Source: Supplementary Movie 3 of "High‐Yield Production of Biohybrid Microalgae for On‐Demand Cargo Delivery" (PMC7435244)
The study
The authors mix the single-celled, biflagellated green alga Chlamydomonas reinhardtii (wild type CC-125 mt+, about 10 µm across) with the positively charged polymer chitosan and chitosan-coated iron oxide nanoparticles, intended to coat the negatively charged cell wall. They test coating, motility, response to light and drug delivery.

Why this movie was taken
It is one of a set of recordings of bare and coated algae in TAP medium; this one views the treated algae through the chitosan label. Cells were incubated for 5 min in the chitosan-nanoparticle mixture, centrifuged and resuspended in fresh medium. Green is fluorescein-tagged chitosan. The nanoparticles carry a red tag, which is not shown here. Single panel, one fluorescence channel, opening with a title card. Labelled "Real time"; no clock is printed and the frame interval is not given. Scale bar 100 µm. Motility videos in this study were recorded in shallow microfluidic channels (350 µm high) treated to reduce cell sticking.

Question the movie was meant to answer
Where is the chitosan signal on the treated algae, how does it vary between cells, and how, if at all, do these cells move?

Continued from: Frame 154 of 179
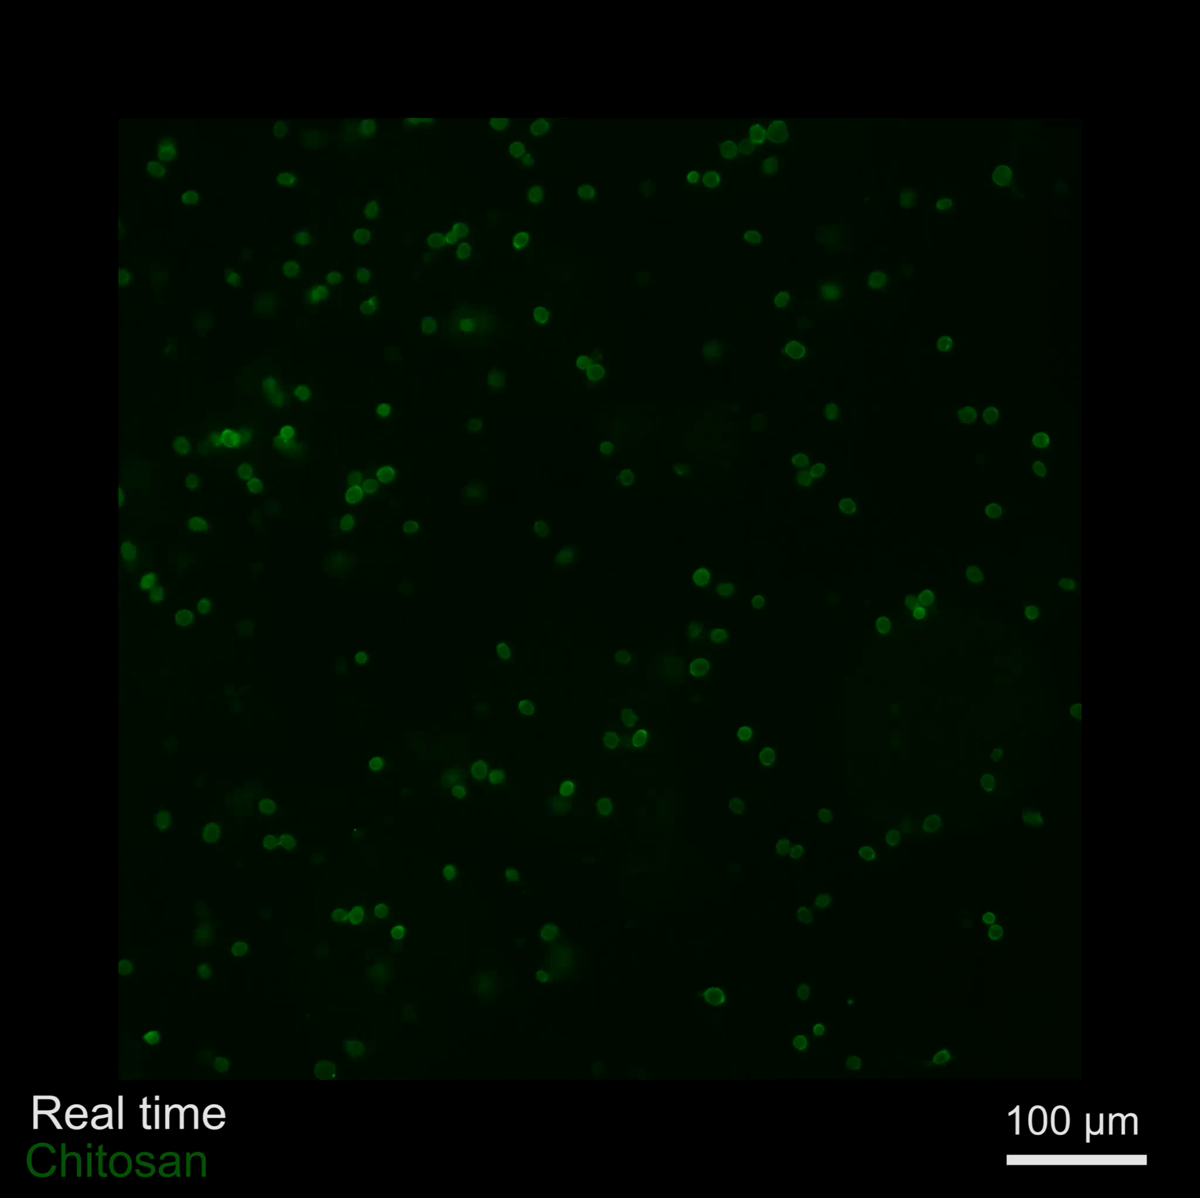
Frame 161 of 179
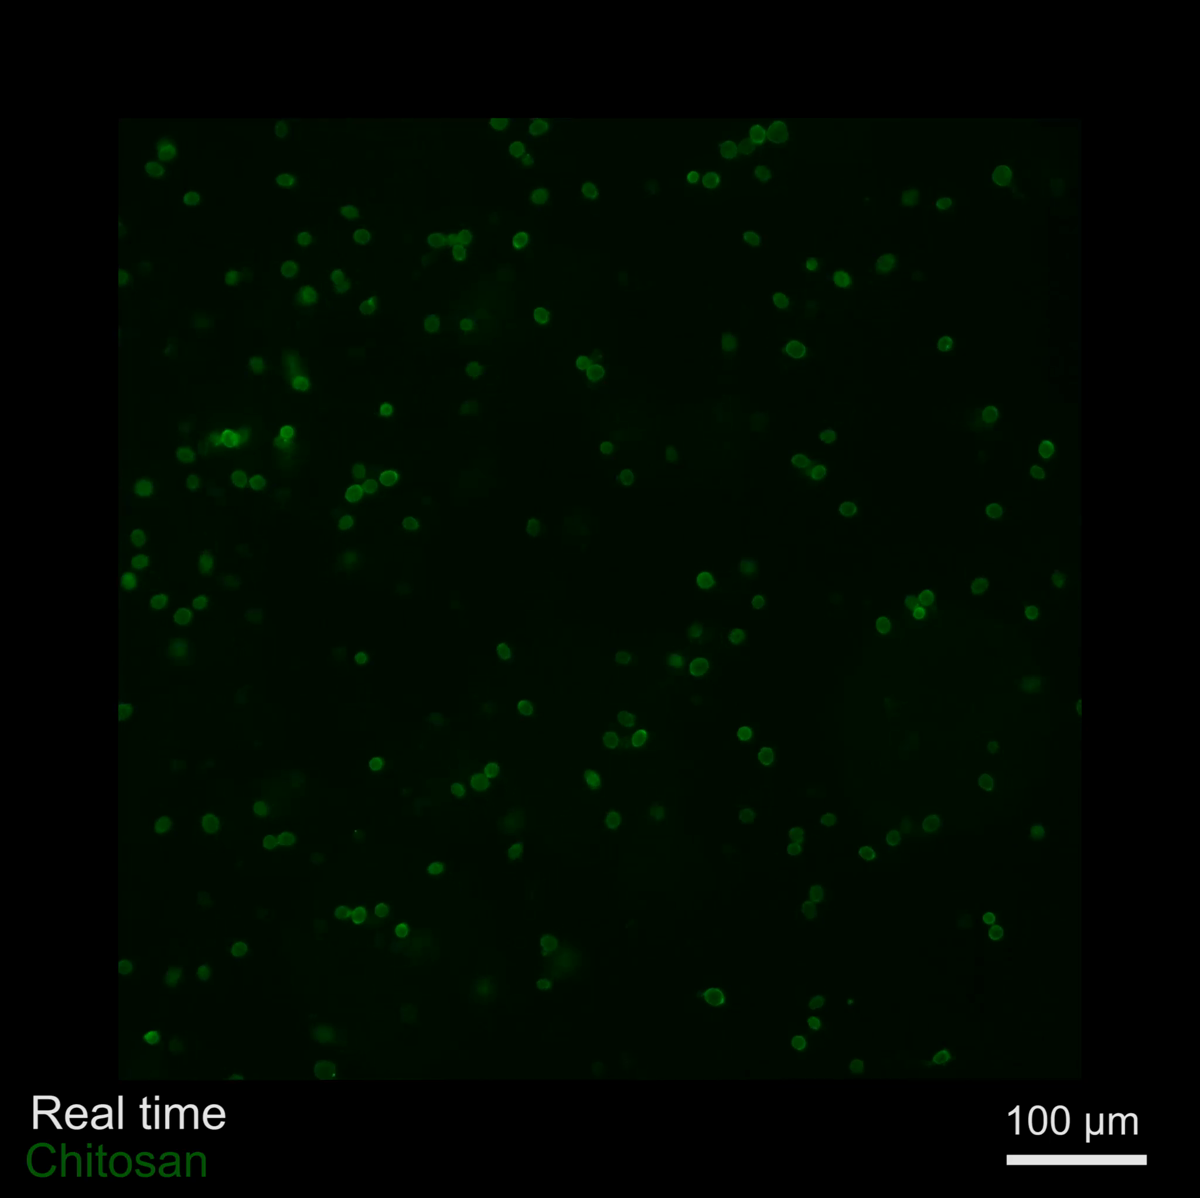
The coated algae keep swimming on their own courses, and one meeting noted last time now comes undone. At the left edge, the pair that had just closed to about 11 µm opens to about 26 µm between centres, so that contact was temporary. On the right side, the approaching cell continues about 16 µm until its blurred label overlaps its nearly still partner, probably because it is swimming above or below it; whether they touch is unknown.

Two other meetings last. In the lower half left of centre, the two cells that have just met stay in contact and turn together by about 70°. Below the bright cluster, the swimmer that joined a still, rimmed cell around frame 119 remains beside it, swinging back by roughly 30-40°. Both couples formed from separate cells, so unfinished division cannot explain them; chitosan, flagellar adhesion or close circling could.

Sustained flagellar thrust fits a rimmed cell near the left edge, which travels about 27 µm on a steady course past stationary neighbours. Slightly above it, another enters from the edge as a haze and condenses into a compact cell. The diagonal row and bright cluster hold, though the row's newcomer shifts by about 6 µm. In-focus swimmers keep their chitosan rims.

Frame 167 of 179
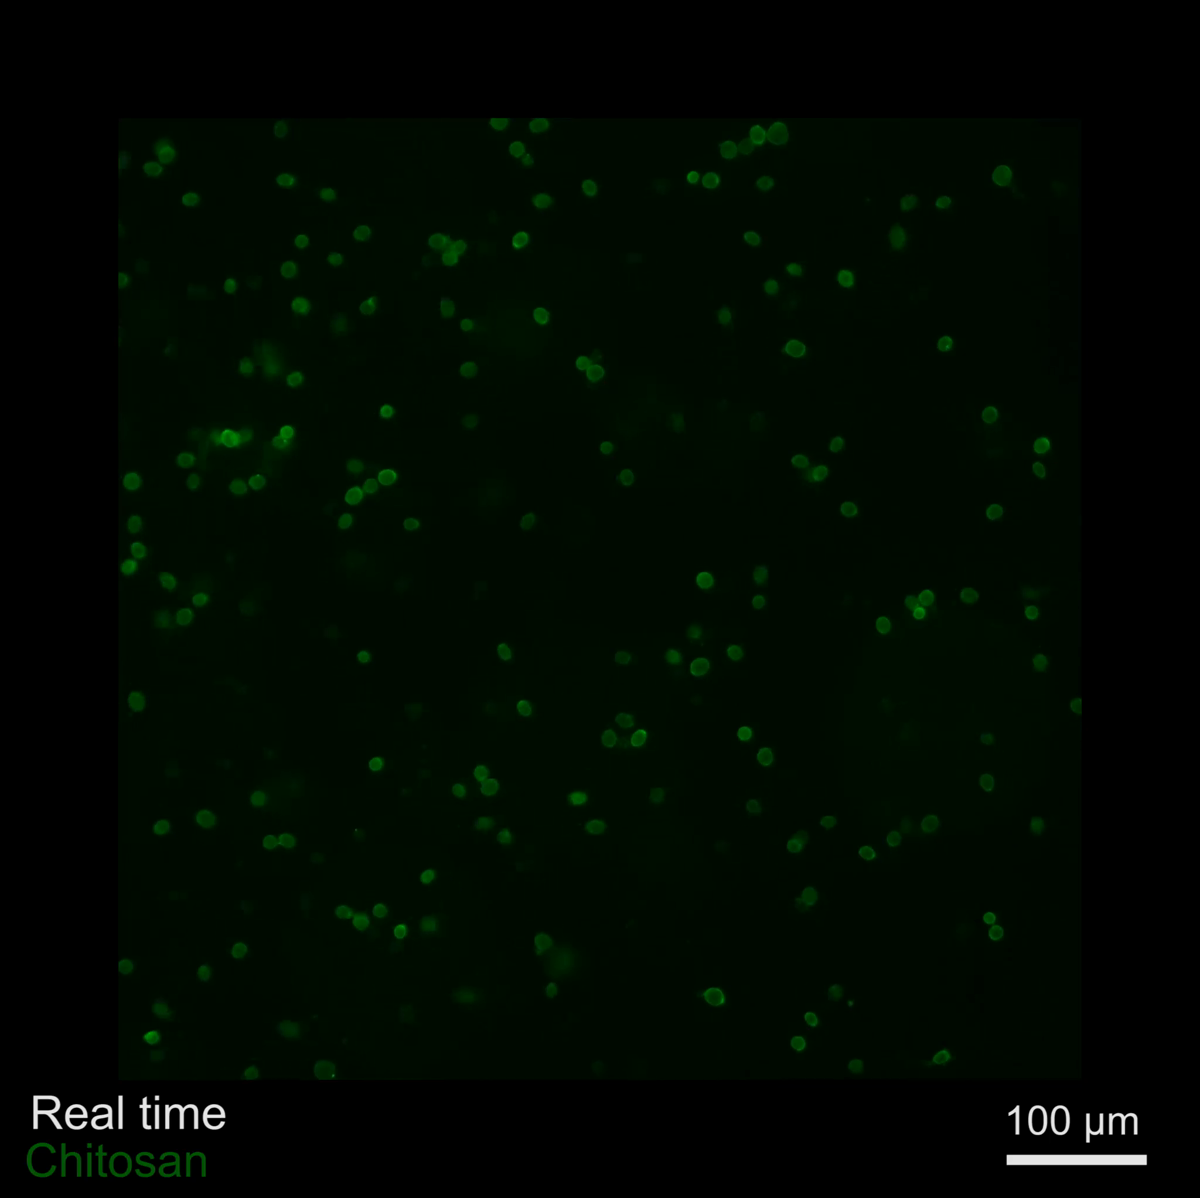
The coated algae keep propelling themselves independently, shown best in the upper left, where two overlapping cells part in nearly opposite directions. One moves about 15 µm toward the top while the other goes the opposite way and blurs, leaving them roughly 45 µm apart. Neither drift nor a lasting chitosan link explains that; flagellar thrust does.

Left of centre in the lower half, the two cells that met around frame 154 stay about 14 µm apart while turning through roughly another 95° around a nearly fixed midpoint, in the same sense as before. Having met as separate swimmers, they are not undivided daughters. They may be stuck together, perhaps by chitosan, though close circling remains possible.

Near the left edge, three cells shift about 10 µm together with little change in spacing, perhaps in weak local flow. Close by, one blurred cell swims about 24 µm to a still, rimmed neighbour, while another moves the opposite way and overlaps a second, so flow cannot explain all movement here. The diagonal row and bright cluster hold, and in-focus swimmers keep their chitosan rims.

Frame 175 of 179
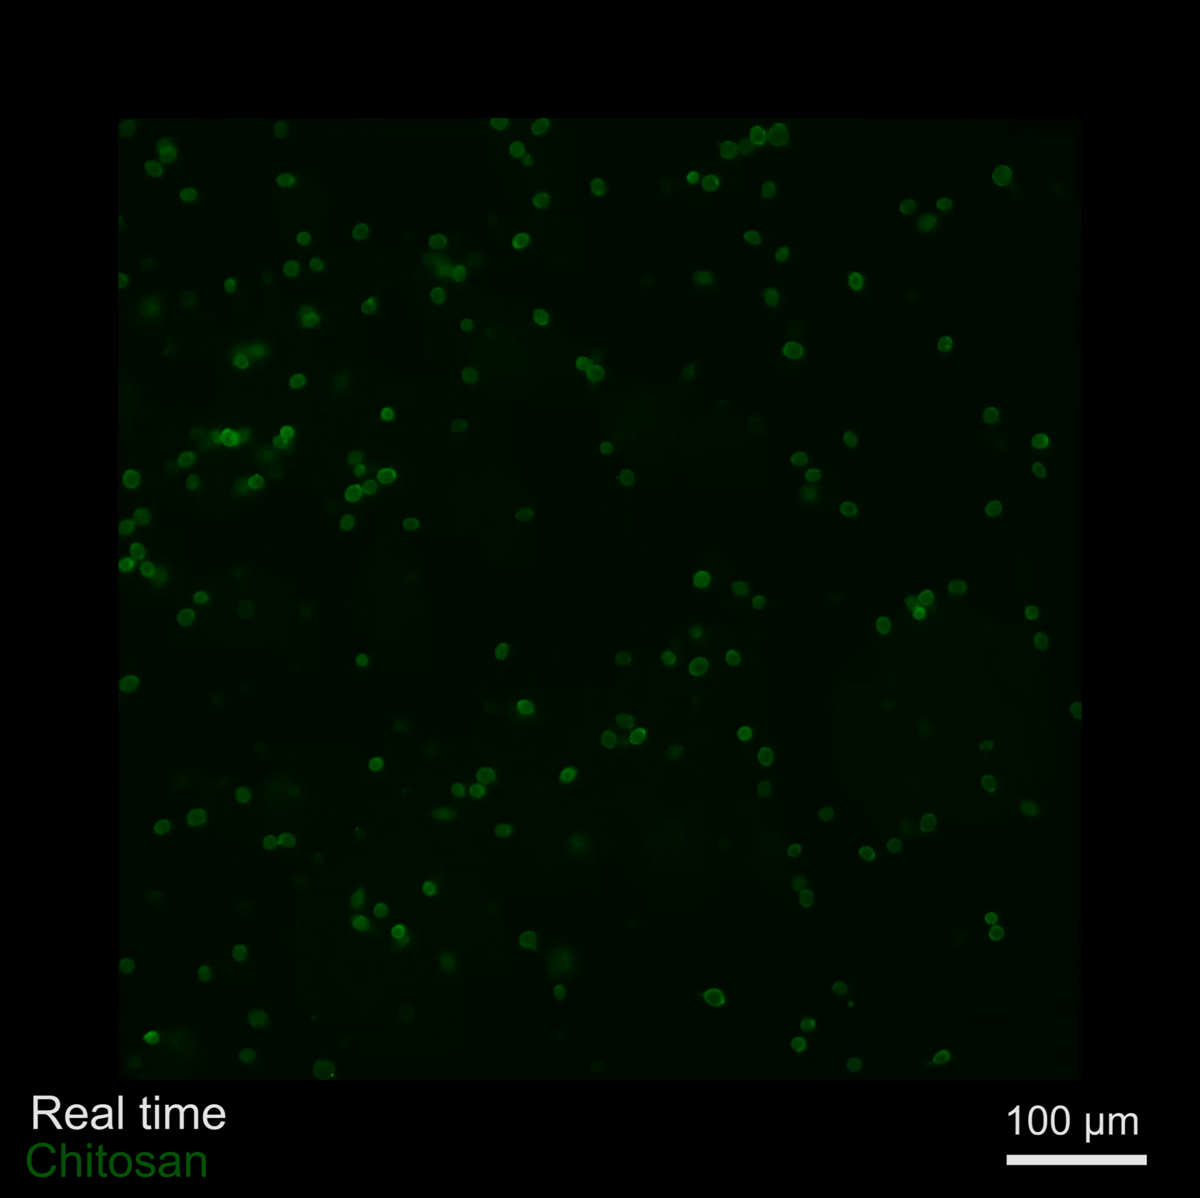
The coated algae keep swimming under their own power, and one pair now gives stronger evidence of a lasting link. Left of centre in the lower half, the two cells that met around frame 154 rotate by roughly another 110°, passing through a level alignment, while their spacing stays at about 13-15 µm and their midpoint hardly moves. They have now gone about three-quarters of a turn together, always in the same sense. Chitosan adhesion could hold them as unseen flagella turn the pair, though sustained close circling is still possible; because they arrived separately, shared division is not.

Elsewhere contacts remain temporary. Near the left edge, a blurred cell leaves its still, rimmed neighbour by about 32 µm and overlaps another cell that has itself moved about 16 µm. In the upper left, a tight trio loosens as one member stays and another moves away. Beside the fixed diagonal row, a second small body appears near the newcomer, probably by entering focus.

In-focus swimmers still have chitosan rims, so propulsion persists with the coating in place.

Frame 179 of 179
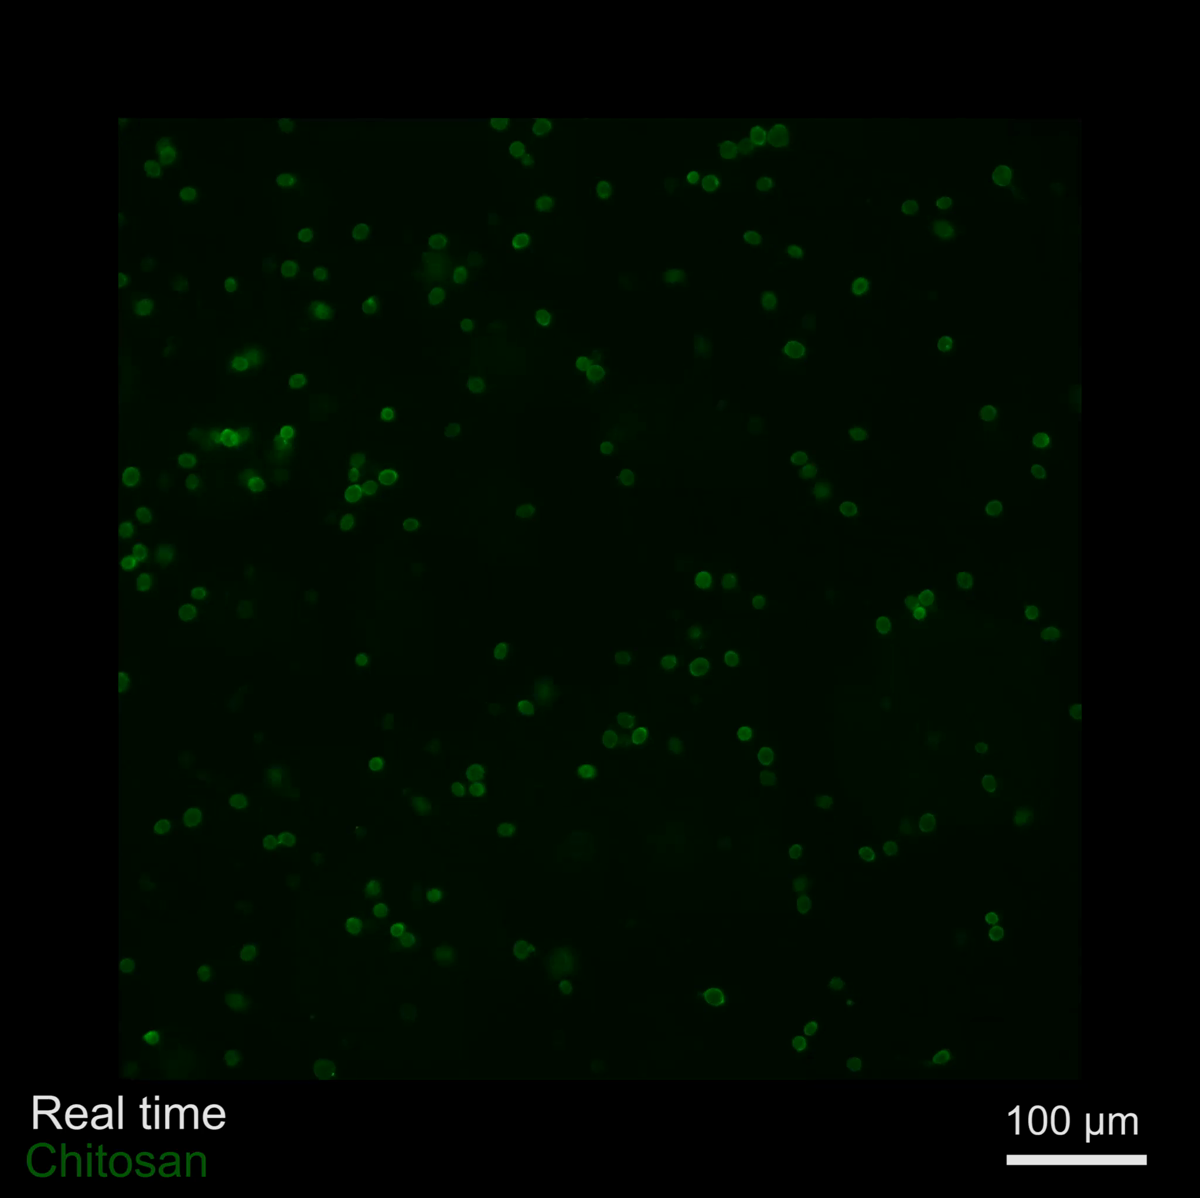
The coated algae are still swimming independently as the movie ends. Near the left edge, two overlapping cells part in opposite directions, widening from about 10 to 25 µm, while a cell above centre covers about 21 µm on a steady course. Left of centre, a blurred swimmer emerges from beside a rimmed cell and moves about 18 µm away, leaving that cell in place and showing again that overlap can imitate heavy chitosan loading. A haze in the upper left condenses into a compact cell as it enters focus.

Toward the bottom, a cell shifts about 8 µm with a small chitosan-labelled spot still at its rim, probably an aggregate bound to the wall. The rotating pair in the lower half is still together, turned by about 30° more. The diagonal row and bright cluster hold, so adhesion there remains possible.

Overall, chitosan marks the cell surface unevenly and coexists with self-propulsion. The median path speed of the moving cells stayed at about 1.5-2.2 µm per frame in every interval, so they did not tire or slow. Most contacts broke, but a few held while the cells kept turning. Whether the coating itself costs speed cannot be judged here without uncoated cells and a frame interval, and flagellar coating and nanoparticle load remain unseen.

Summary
Chitosan, a polycation, probably binds electrostatically to the anionic glycoprotein wall of Chlamydomonas, while unseen flagella pull the coated cell along. With no clock, times are frame numbers. Frame 1 is a title card. By frame 62, in-focus cells carry chitosan rims of uneven strength, some with arcs, spots or, in two fixed cells, a trailing strand. From frame 71, some cells swim on unrelated headings and in and out of the focal plane, typically covering 10-35 µm between viewed frames, while many neighbours hardly move. Others swim in tight loops of about 5-11 µm radius, one lap per roughly 16-50 frames, such as a cell left of centre from frame 82 and an oval one below centre from frame 117. Most contacts break, at around frames 82-88, 112-116, 140-146 and 161-167, but some last. An upper-left pair turns more than half a turn in contact from frame 92 to 119. Two swimmers in the lower half meet at about frame 154 and turn together by about 300° to the end. Swimmers keep their rims, and moving cells show no slowing over the movie. Chitosan coating is therefore compatible with propulsion and seldom glues cells together permanently.

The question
The movie answers partly. Location is fairly clear: frames 62, 94 and 179 show chitosan mainly at the cell rim, consistent with the wall, although widefield imaging cannot exclude some internal signal. Variation is visible as strong, faint and spotted rims, but defocus and overlap (resolved at frames 122 and 146) prevent ranking by brightness, and uncoated cells could be invisible. Movement is clear in kind: independent swimming in three dimensions (frames 71, 82, 146, 167), circling in place, joint turning of touching cells, and many nearly fixed cells, with perhaps weak local flow (frames 94 and 167). Absolute speed, any cost of coating, the flagellar beat and nanoparticle load are not answered here. In the study's companion brightfield recordings, moving coated cells cover about 2.1 µm per frame and bare ones 1.9-2.1, so no large slowing is apparent there, though equal frame intervals are assumed.

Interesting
1. Roughly one in ten cells followed for long enough circles in a tight loop. I am confident of the loops, not of their cause: unequal or lost flagella, a wall, or a helix with little forward pitch. In other work, cells with a single flagellum rotate with little translation (PMC12053360), and normal cells roll at 1-2 Hz along helices (PMC7617974). Bare cells in the companion recordings circle about as often (about 5-9%), so the coating is probably not the reason. High-speed imaging of flagella in circling cells would decide.

2. Some swimmers meet and stay. The lower-half pair (frames 154-179), an upper-left couple (about 110-145) and a swimmer beside a still cell below the bright cluster (119-173) all formed during the movie, so they are not undivided daughters. The fixed diagonal row likewise gains neighbours: three cells at frame 122, about four at 146 and five at 179. Weak chitosan adhesion, flagellar contact or lingering could each explain this. Recordings of bare and coated cells at equal density, with z-stacks, would compare how long contacts last.

3. Many rimmed cells hold almost the same place from frame 94 to 179 while others swim. Nearly fixed cells are also common among bare cells in the companion recordings, so chitosan need not be what holds them; flagellar adhesion or flagellar loss would do. Imaging flagella in coated and bare cells, and a flagellar-adhesion mutant, would separate these.

4. Some cells carry a localized chitosan spot, including one in the upper left that wobbles in place from frame 94 to 179. The spot might be an aggregate, or polymer gathered at a particular pole or at a tether. The spot is clear, but a preferred site is a guess. Confocal imaging with flagellar and eyespot markers would map it.

